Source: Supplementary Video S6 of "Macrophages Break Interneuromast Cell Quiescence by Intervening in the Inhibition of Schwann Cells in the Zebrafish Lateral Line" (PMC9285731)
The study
The authors destroy neuromasts, the sensory organs of the zebrafish lateral line, by fin amputation or a drug-activated enzyme, and ask which cells and signals affect regeneration.

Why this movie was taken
To map macrophages along the trunk after neuromast ablation. Larvae carry mpeg1:mCherry (macrophages, red) and three green labels: FoxD3:GFP (Schwann cells), Et(HG7L) (interneuromast and mantle cells) and punctate NTR-hKikGR (lateral line cells, strongest in neuromasts). Metronidazole, given at 3 days post-fertilization for 12 h, kills neuromast cells expressing NTR. Light-sheet z-stacks around neuromasts L3-L5 are shown as maximum projections, 5 min per frame, from 0 to about 12 h after drug washout; the clock is h:min. Top: bar chart of recruited macrophages per section in each frame. Middle: merged channels with tracking. Bottom: red channel with tracking. Dashed lines divide the trunk into 13 sections, each 100 µm wide. Purple circles and coloured lines mark tracked macrophages; those not contacting the lateral line were excluded. Scale bar 50 µm.

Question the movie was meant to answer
How are macrophages distributed along the lateral line after neuromast ablation, and does this change over time?

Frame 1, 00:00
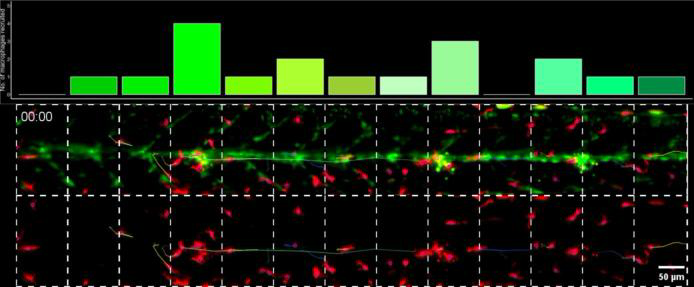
The posterior lateral line is a chain of neuromasts, each a rosette of mechanosensory hair cells enclosed by support and mantle cells, strung along the trunk to sense water flow. Interneuromast cells link the organs, and Schwann cells ensheathe the nerve beneath, so the green labels together trace one continuous cord with three swellings, L3-L5. Macrophages (mpeg1:mCherry) normally patrol the skin and underlying tissue and clear dying cells. Here, nitroreductase has converted metronidazole into a toxic product inside neuromast cells for 12 h, and the movie asks where macrophages gather along the cord and whether they stay.

At washout macrophages press against all three neuromasts. Counts peak at 4 and 3 in the sections holding two of them; the third sits on a section border, with 2 and 1 on its two sides, while most other sections have 0 or 1. This fits local attractants from dying cells, but no pre-drug baseline is shown, and uninjured posterior neuromasts also keep 1-2 macrophages within 25 µm (PMC7820375). Loose puncta around the neuromasts may be fragments of killed cells, yet NTR-hKikGR is itself punctate in lateral line cells; overlap with mCherry may mean engulfment, but projection through depth or photoconverted KikGR could mimic it. Many macrophages remain off the cord, uncounted, as a possible reserve. Several traces already run along the cord, so they must show movements still to come and hint that macrophages use it as a path between organs.

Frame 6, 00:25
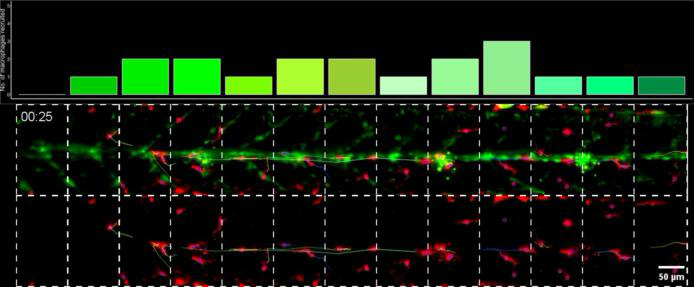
Macrophages are beginning to redistribute along the lateral line rather than simply accumulating at the injured organs. Contacts at the neuromast with the highest initial count fall from 4 to 2 by 00:10 and its mCherry cluster thins, while those at the middle neuromast go from 3 to 2. The total barely changes (18 to 19), so contacts are spreading into the spaces between organs, although single cells crossing section borders account for some of the changes.

One macrophage shows this directly: it leaves the flank of the middle neuromast and moves about 95 µm along the cord toward the next organ, quickly at first, then nearly pausing. Its elongated body hugging the cord strengthens the idea of a shared path, probably using Schwann or interneuromast cells as a substrate or cue source. Another macrophage stretches up toward the cord from below, supporting the idea of a nearby reserve. Departure may mean local clearance is finishing or that these cells are patrolling; 25 minutes cannot distinguish them.

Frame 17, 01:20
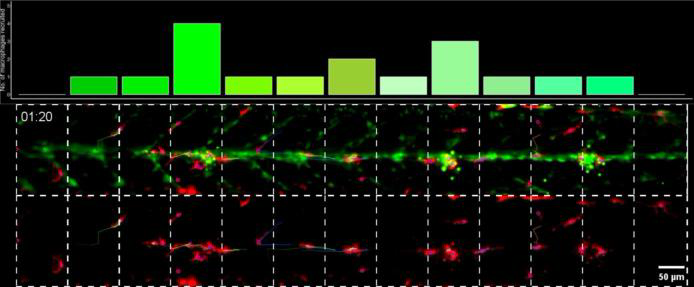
The macrophages are gathering at the organs again, so the earlier dispersal now looks like a brief excursion, not the end of clearance. Contacts at the neuromast with the highest initial count hold at 2 until 01:00, then return to 4; the middle neuromast rises from 2 to 3. The total slips from 19 to 17, so the gain is mostly local redistribution, though some is cells crossing section borders.

One macrophage on the cord creeps about 40 µm back to the first organ's flank at roughly 1 µm/min, while another stretches along the cord toward its opposite side. At the third neuromast, a macrophage closes in from beyond the organ without raising the count, because it stays within one section. Dying cells or debris probably still release attractants.

The reserve is also exchanging with the cord: the macrophage reaching up from below appears to join it, then move along it. Another, off the cord, climbs an oblique GFP-positive strand, perhaps guided by Schwann cells or the muscle-segment boundary.

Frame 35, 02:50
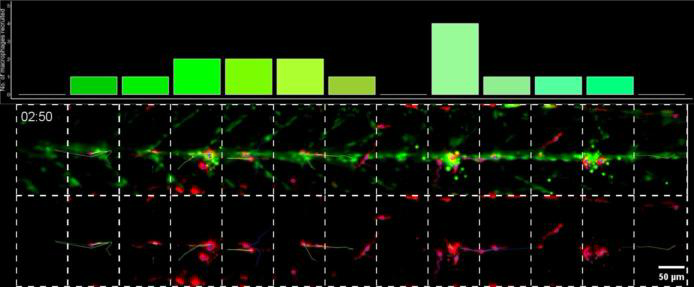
The macrophages are turning over at the organs while a few stay put, so neuromast occupancy looks like visiting and leaving rather than steady build-up. Contacts at the first neuromast drop from 4 to 2 by 01:50, return briefly to 3, and end at 2; the regathering I described at 01:20 was therefore also temporary. The middle neuromast mostly holds 3 to 4, apart from a dip to 2 around 02:00, gaining one as the neighbouring section empties, and the total stays near 16.

One macrophage leaves the first organ's flank and creeps about 50 µm along the cord. The macrophage on the oblique GFP-positive strand climbs until about 01:50, pauses, then returns down it and rejoins the cord beside that cell. This two-way trip strengthens the case for strands as tracks and argues against a simple one-way pull from the wound.

A rounded macrophage stays beside the first neuromast throughout, and mCherry overlaps the rosette; these residents are probably handling debris while the elongated cells patrol.

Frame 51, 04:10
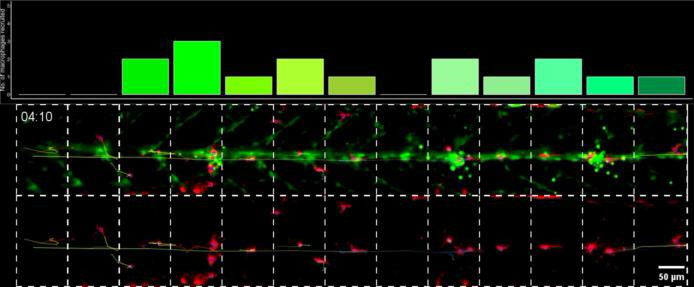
The macrophages are now letting go of the middle neuromast, so its steady occupancy at 02:50 also proves temporary. Contacts rise briefly from 4 to 5 at 03:10, drop to 2-3 from 03:25 and settle at 2 by 04:00. The mCherry overlapping the rosette largely disappears, and one macrophage moves off below the organ, away from the cord. The surrounding puncta persist, so either clearance is incomplete or many puncta are not debris that attracts macrophages.

Between the middle and third organs the reserve moves the opposite way: a macrophage stretched obliquely above the cord draws down onto it by about 03:30, then lies flattened along it, as the local count goes from 1 to 2. The first neuromast fluctuates between 2 and 3, with macrophages still at its flank. The total peaks near 21 at 03:15 and returns to 16, suggesting exchange between cord and surrounding tissue.

A long trace now spans most of the cord although no macrophage has travelled that far yet. Traces in this movie are drawn before the movement they record, so it may mark a journey still to come.

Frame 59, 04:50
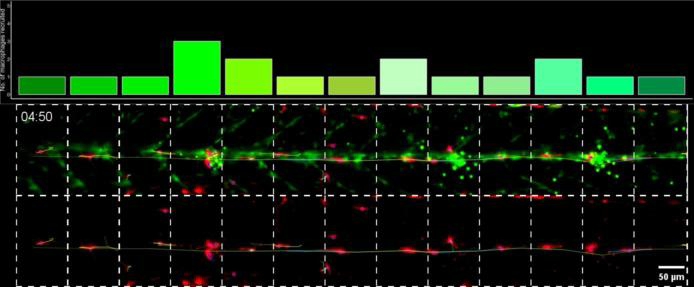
One macrophage is now using the lateral line as a fast through-route. From the cord's end beyond the first neuromast at 04:15, it runs about 720 µm to the stretch just before the middle neuromast by 04:50. This is a steady 20 µm/min or so, against roughly 1 µm/min for the crawlers. An extra count passes from section to section with it, briefly lifting the first organ from 3 to 4, so it does not stop there. An elongated body appears one step farther along the cord in each frame, although 5-min sampling leaves identity inferred. Its straight path suggests contact guidance by the cord, with local debris cues not enough to halt it.

Other macrophages remain local. One drops from above the cord before the first organ and flattens along it, while another leaves the middle neuromast toward the gap the runner enters, taking that organ from 2 to 1. The first organ keeps its 3, so resident and travelling behaviours coexist.

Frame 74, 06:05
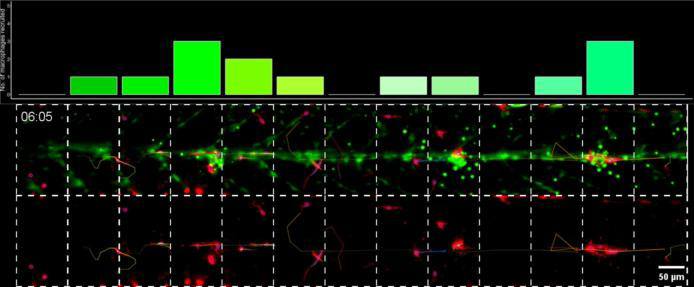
The macrophages are concentrating at the third neuromast while the cord between organs thins out. The fast runner reaches it first: it passes the middle organ without stopping, crosses the next stretch by 05:10 and lies against the third rosette from 05:15. It has then covered about 1.1 mm in an hour, past two injured organs. Another macrophage waits about 70 µm short of the organ until 05:40, then covers roughly 50 µm in 10 min and merges with the mCherry over the rosette. A third dashes in from the far side between 06:00 and 06:05, about 95 µm. The organ lies on a section border; its outer section dips from 1 to 0 as a cell leaves the far flank, then reaches 3, while one macrophage stays on the rosette throughout. Arrival from both sides suggests a renewed local attractant, probably late-dying cells or debris, though resident macrophages could also signal.

The middle neuromast, which I described as being released at 04:10, is re-engaged: a flanking macrophage moves onto its rosette by 05:30 and stays, although the section's count ends unchanged at 1. The first organ holds 3 apart from a brief 2 near 05:05, so the organs appear to recruit on separate schedules.

Elsewhere the total falls from 18 to 14. One macrophage leaves the cord beyond the first organ and climbs into surrounding tissue, showing that exchange with the reserve runs outward too.

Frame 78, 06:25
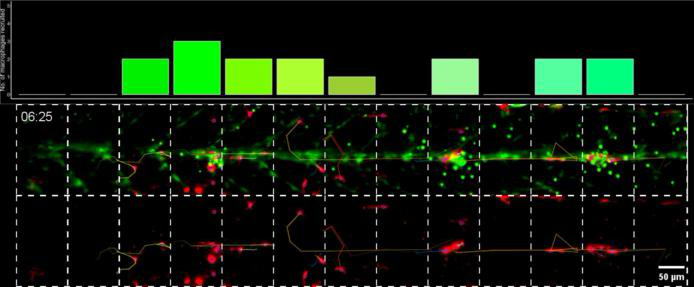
The macrophages begin to swap between organs: one leaves the third while the middle gains one. Contacts in the two sections that share the third organ stay at 4 together and mCherry over the rosette remains dense, so this is a single departure, not a release of the gathering. The departing macrophage stands at the organ's edge at 06:15, is about 30 µm above the cord by 06:20, then drops back onto it farther from the organ by 06:25. This fast detour looks more like a search than straight travel along the cord.

At the middle organ, a waiting macrophage elongates along the cord and covers roughly 50 µm in 10 min. It joins the one already on the rosette by 06:15, raising contacts from 1 to 2. Lingering debris probably attracts it, though signals from the resident could contribute.

The first organ holds 3. The total rises from 14 to 16 as tracking picks up two macrophages still off the cord, one above and one below it, before the middle organ. These counts therefore include reserve cells not yet visibly in contact.

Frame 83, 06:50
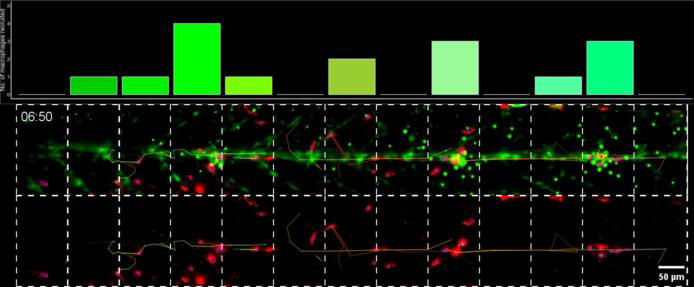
The macrophages are exchanging between neuromasts, again using the cord as a fast route. The macrophage I described as leaving the third organ first returns to its edge by 06:30, then departs. It then covers roughly 150 µm in 10 min and merges with the middle rosette by 06:50, as a count passes through the intervening section. The pair there had already separated, one lying above the organ and one stretching below it, but both are still close, so the rise from 2 to 3 is a net arrival. Lingering debris probably draws the newcomer.

The two counted reserve cells behave differently. The upper macrophage descends onto the cord by 06:40, flattens along it and runs toward the middle organ. The lower one crosses the cord by about 06:40 and stops roughly 45 µm above it. Cord contact can therefore redirect a macrophage but does not always capture it.

The third organ's two sections still total 4 despite the departure, so another cell in its cluster is probably now counted, with no arrival visible. The first rises from 3 to 4 as its neighbour loses one, possibly only a border crossing. The total ends at 16, unchanged, so redistribution dominates.

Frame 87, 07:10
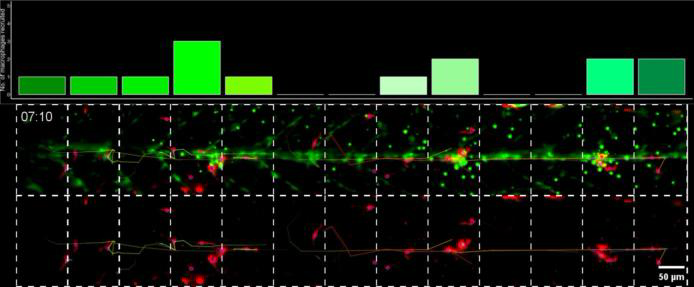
The macrophages are now running the opposite way, from the middle neuromast to the third, so the cord carries two-way traffic. One macrophage emerges about 20 µm past the middle organ at 06:55, covers roughly 100 µm in 5 min and merges with the mCherry at the third by 07:05. It may be the cell that had just arrived from there, but identity is lost in the cluster. Its speed, about 20 µm/min, matches the earlier runner, suggesting a distinct fast mode with contact guidance by the cord.

Contacts in the two sections sharing the third organ still fall from 4 to 2 as the section beyond rises from 0 to 2, so macrophages leave on its far side while others remain against the rosette.

Both former reserve cells now head for the middle organ. The one that came from above completes its run to the organ's flank by about 07:05. The one that had stopped above the cord drops back by 07:00 and travels about 110 µm along it, so capture was only delayed. The middle organ's contacts nevertheless fall to 2, so cells there keep turning over. The first organ's drop from 4 to 3 may be a border crossing. The total slips from 16 to 14.

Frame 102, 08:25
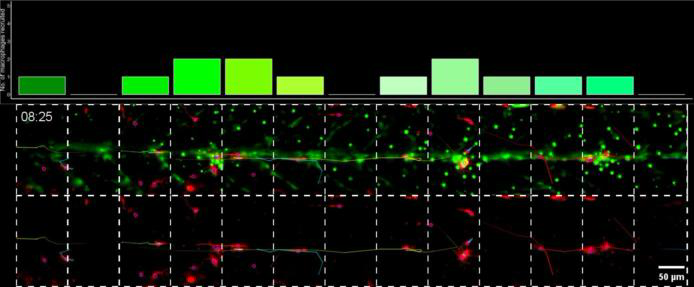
The macrophages are now spread more thinly along the lateral line, with new cells entering the cord as others shift along it. The first neuromast falls from 3 to 2 after a brief 4 while its neighbour rises from 1 to 2, possibly a border crossing. The third organ's outer section falls from 2 to 1 while its inner one rises from 0 to 1, so occupancy there is unchanged, and the section beyond empties. The total barely changes (14 to 13), so most of this is redistribution.

One macrophage emerges past the first organ by 08:00 and covers about 230 µm in 25 min, nearing the middle organ. Its roughly 9 µm/min falls between crawlers and runners, weakening my idea of one distinct fast mode.

Off-cord cells join from both sides. A reserve macrophage below the cord climbs an oblique path after 08:10 and flattens along the cord toward the first organ by 08:25. Another leaves the tissue above the middle organ at about 07:50, slants down onto the cord before the third organ by 08:10, dips about 45 µm below it and is back by 08:20.

The middle rosette keeps strong mCherry overlap while its contacts fluctuate between 1 and 3 and end at 2, so debris handling probably continues there, though overlap in projection cannot prove engulfment.

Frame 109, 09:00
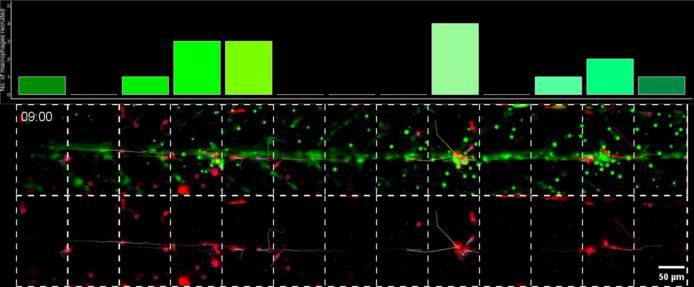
The macrophages are gathering again at all three neuromasts while the cord between the middle and first organs empties, so the thinning at 08:25 was temporary. Contacts rise from 2 to 4 at the middle organ, 2 to 3 at the first and 2 to 3 over the two sections sharing the third. The total goes from 13 to 16, pointing to recruitment as well as redistribution.

The macrophage that was nearing the middle organ waits about 80 µm short until 08:50, then accelerates and merges with the rosette by 09:00. This wait-then-run resembles the approach at 06:05, so a macrophage probably switches gait when it senses a renewed debris cue or a signal from the residents. The second added contact has no clear source; it may be the cell that stretched out below the organ and is no longer separate.

The macrophage that had descended onto the cord before the third organ moves roughly 90 µm to its flank by 08:35. The reserve cell that had joined the cord on the other stretch advances to within about 90 µm of the first organ by 08:35 and stops there. The neighbouring section gains a count with it, but the first organ's own rise may be only a border crossing.

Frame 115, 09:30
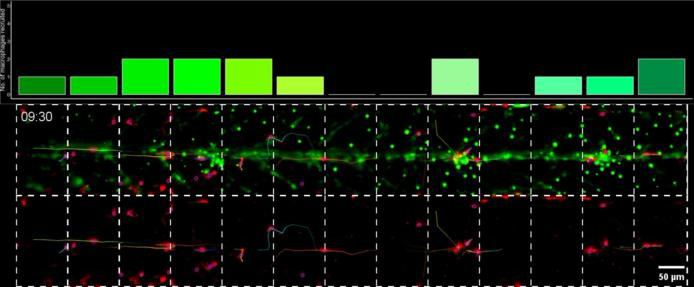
The macrophages are letting go of all three neuromasts, so the gathering at 09:00 was another short visit. Contacts fall from 4 to 2 at the middle organ, 3 to 2 at the first (after a brief 4) and 3 to 2 over the two sections sharing the third. The total slips only from 16 to 15, so most cells are spreading along or beside the cord.

The clearest change is at the first organ. Its rosette loses its mCherry overlap between 09:10 and 09:25, and the rounded macrophage that had sat beside it since washout elongates and begins to slide off below. A long-term resident can therefore be released too.

Others leave by different routes. One macrophage climbs obliquely from the middle rosette to about 70 µm above the cord by 09:20. Near the first organ, another creeps roughly 90 µm along the cord away from the middle organ, while a neighbour pivots and stretches down off the cord. A third leaves the third organ's far flank along the cord. No shared direction suggests weakening local retention, probably as debris is handled, more than one new distant attractant.

Between the first and middle organs, one cell flattens along the cord and advances about 90 µm, mostly after 09:15, as another climbs off nearby. mCherry still overlaps the middle rosette, so some residents remain.

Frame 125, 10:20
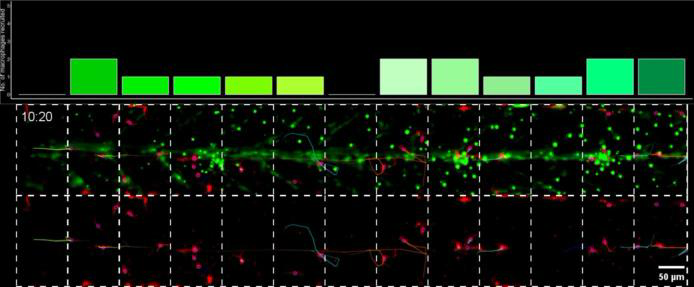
The macrophages are turning over at the middle neuromast while the first organ is left almost free of them. At the first, the former resident and its companions drift farther below the cord by 10:10, no mCherry overlaps the rosette, and contacts end at 1, held by a rounded cell about 40 µm along the cord. Puncta in the rosette remain, so its release need not mean that every punctum has been cleared.

At the middle organ contacts briefly reach 3, fall to 1 at 10:05, then return to 2. One macrophage leaves the far flank and settles about 50 µm along the cord. Another descends roughly 70 µm from above between 09:45 and 10:05, then merges with the cluster; it may be the cell that climbed away earlier. mCherry over the rosette thins, but an elongated macrophage stays at its edge, so residual debris probably still holds some cells.

Before the middle organ, a macrophage creeps about 100 µm toward it by 10:05, then turns off below the cord. Another rises from below, reaches the cord by 10:10 and turns away from the organ. Farther back, the cell that had climbed off arcs back down onto the cord. Such detours suggest local search more than steady attraction. The third rises to 2, and the total is nearly unchanged (15 to 16).

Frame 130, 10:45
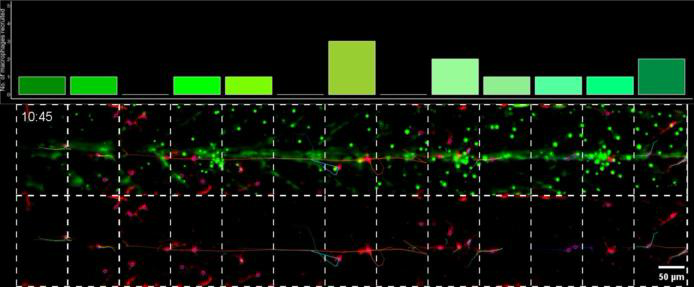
Three macrophages now converge on a stretch of lateral line with no neuromast, between the first and middle organs, so clustering alone does not mark an injured organ. Contacts there rise from 0 to 3 as the neighbouring sections empty, while the total slips from 16 to 14.

One macrophage drops from above onto the cord and runs to the middle organ's edge by 10:35. It then reverses and covers roughly 115 µm back in 10 min. The cell that had turned off below the cord loops back onto it, and the two merge by 10:45. The third stays below the cord and shifts around a green punctum, possibly inspecting debris, though no uptake is visible. A local cue or macrophage-to-macrophage signal could explain the meeting, but so could chance encounter on a shared track.

The middle organ still holds 2 and the first 1, and mCherry remains at both. The third falls from 2 to 1, possibly by a border crossing, while beyond it an elongated macrophage appears well off the cord.

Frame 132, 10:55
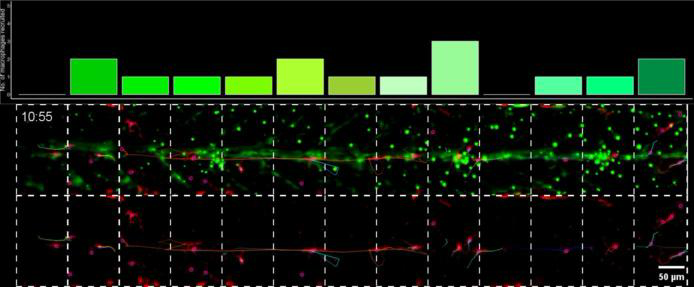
The macrophage meeting between the first and middle neuromasts dissolves within 10 min, so it was a brief encounter, not lasting recruitment to that spot. By 10:50 the merged pair separates. One cell stretches along the cord toward the first organ, covering roughly 100 µm by 10:55, while its partner elongates slowly toward the middle organ. The cell below the cord rejoins it and appears to travel with the first, since their mCherry merges and the section they enter rises from 0 to 2. The green punctum that cell had been circling stays behind, which weakens my suggestion of debris inspection leading to uptake. Opposite departures favour contact on a shared track, possibly with brief mutual repulsion, over a strong local cue.

Meanwhile, another macrophage creeps about 45 µm from the middle organ's flank toward the vacated stretch. That organ's count still rises from 2 to 3, partly as its far neighbour loses one, probably a border crossing, so arrival is not proven. The first and third hold 1, and the total goes from 14 to 16.

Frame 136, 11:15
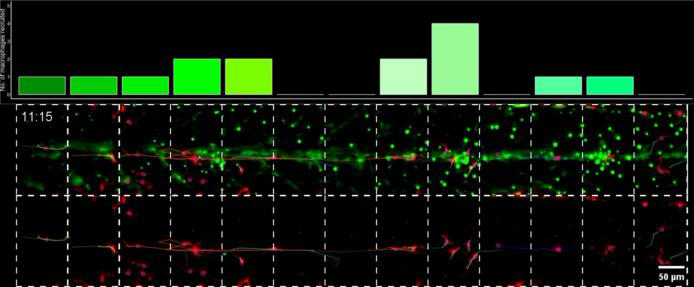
The macrophages that met between organs now resupply the first neuromast, while the middle organ recruits from the reserve. The two cells I described as travelling together separate: the leader covers roughly 165 µm in 10 min to reach the rosette by 11:05, while the follower advances more slowly and pauses before it. The leader probably overshoots, as an extra count passes into the section beyond and returns. By 11:15 mCherry is broader and branched at the resident's flank, and contacts rise from 1 to 2. Turning back after a fast run suggests a local cue from debris or the resident, though identity is inferred.

Another macrophage descends from above the middle organ by 11:05 and stretches against its flank, so the rise from 3 to 4 is genuine recruitment. Before that organ, the other former partner advances and meets the cell that had crept out, another encounter on the shared track.

The third organ holds 1. Beyond it contacts fall from 2 to 0 although macrophages remain off the cord, which accounts for the total slipping from 16 to 15.

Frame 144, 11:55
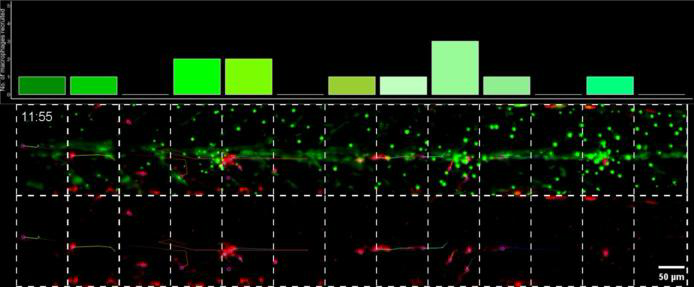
The macrophages are consolidating on the first neuromast while the middle organ loosens its hold. Between 11:20 and 11:40 mCherry crosses the first rosette from its near to its far flank, joins the macrophage below, and then stays as one broad mass. This organ straddles a section border, so its two sections are better pooled: 4, briefly 5, then 4. Debris there probably still holds them.

The follower that paused before this organ does not join. It reverses after 11:40 and runs toward the middle organ, apparently nearing two macrophages between the organs by 11:55. Another leaves the cord on the first organ's other side, dropping about 35 µm below it.

The middle organ falls from 4 to 3 and its mCherry thins, although one macrophage creeps about 105 µm toward it from the third. The third keeps 1 contact, its mCherry smaller. The total slips from 15 to 13, against 18 at washout, so late occupancy is lower but still patchy and shifting, with most contacts around the first and middle organs.

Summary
Metronidazole poisons NTR-expressing neuromast cells, and macrophages probably respond to the debris or signals these leave. They already cluster at all three organs at washout (00:00). Over 12 h they do not accumulate steadily but visit, leave and return. Organs gain and lose cells on separate schedules: the middle one releases macrophages by 04:10, the third gains them by 06:05, and all three gather cells at 09:00 and release some by 09:30. The first keeps a rounded resident for about 9 h, loses it after 09:10, has no mCherry on its rosette by 10:10, and holds a broad macrophage mass after 11:40.

The cord of interneuromast and Schwann cells acts as a shared track. Some macrophages creep at about 1 µm/min, while one runs about 1.1 mm at nearly 20 µm/min, past two organs to the third (04:15–05:15). Others shuttle both ways between organs (06:50–07:05) or meet between them and part (10:45–10:55). Surrounding tissue supplies cells and takes them back. Contacts fall modestly, from about 18 in the first two hours to 15 in the last two, so recruitment looks like local retention on top of continual patrol.

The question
Partly. Macrophages are unevenly distributed, concentrated at neuromasts. Four of the 13 sections hold the three organs (the third sits on a border); they contain 49% of all contacts over the movie, against 31% if contacts were even. That share rises from 42% in the first two hours to 59% at 06:00–08:00 and returns to 43% at the end, so the bias varies but never builds steadily. By 11:55 contacts are fewer but still patchy, with 4 at the first organ (two sections pooled), 3 at the middle and 1 at the third. One larva, no untreated or pre-drug control, small counts, and organs that shift roughly 40 µm across fixed sections prevent attributing the pattern to ablation or testing a decline. Uninjured L4/L5 already have about one macrophage within 25 µm, and neomycin raised contact and phagocytosis there without raising nearby numbers (PMC7820375), so counts alone may miss the response.

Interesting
1. Macrophages change gait: some wait 70–80 µm from an organ, then run in (05:40–06:05, 08:50–09:00), while the long-distance runner ignores two organs and stops at the third. This could mean they respond to pulsed cues from late-dying cells or resident macrophages. I am moderately sure of the behaviour but unsure of the cause. Faster imaging with calcium or cell-death reporters, and laser removal of residents, would test it.

2. Macrophages repeatedly follow the cord in both directions, suggesting contact guidance. I am fairly confident they follow it, though projection hides depth. A three-dimensional rendering among the paper's other movies shows macrophages squeezed between two parallel green strands, probably the Schwann and interneuromast layers, so the track may be the gap between them. Ablating each layer separately, with the neuromasts intact, would show which cells, if either, guide them.

3. Green puncta, densest near the organs early, become more numerous across the trunk by 07:10 and persist, yet macrophages do not visibly clear them. They may be dispersed debris, or KikGR in living cells: in another of the paper's movies similar puncta lie inside an intact primordium and neuromast. I am confident of the spread but not its identity. Death markers, photoconversion to distinguish old from new protein, and single z-planes to check uptake would help.

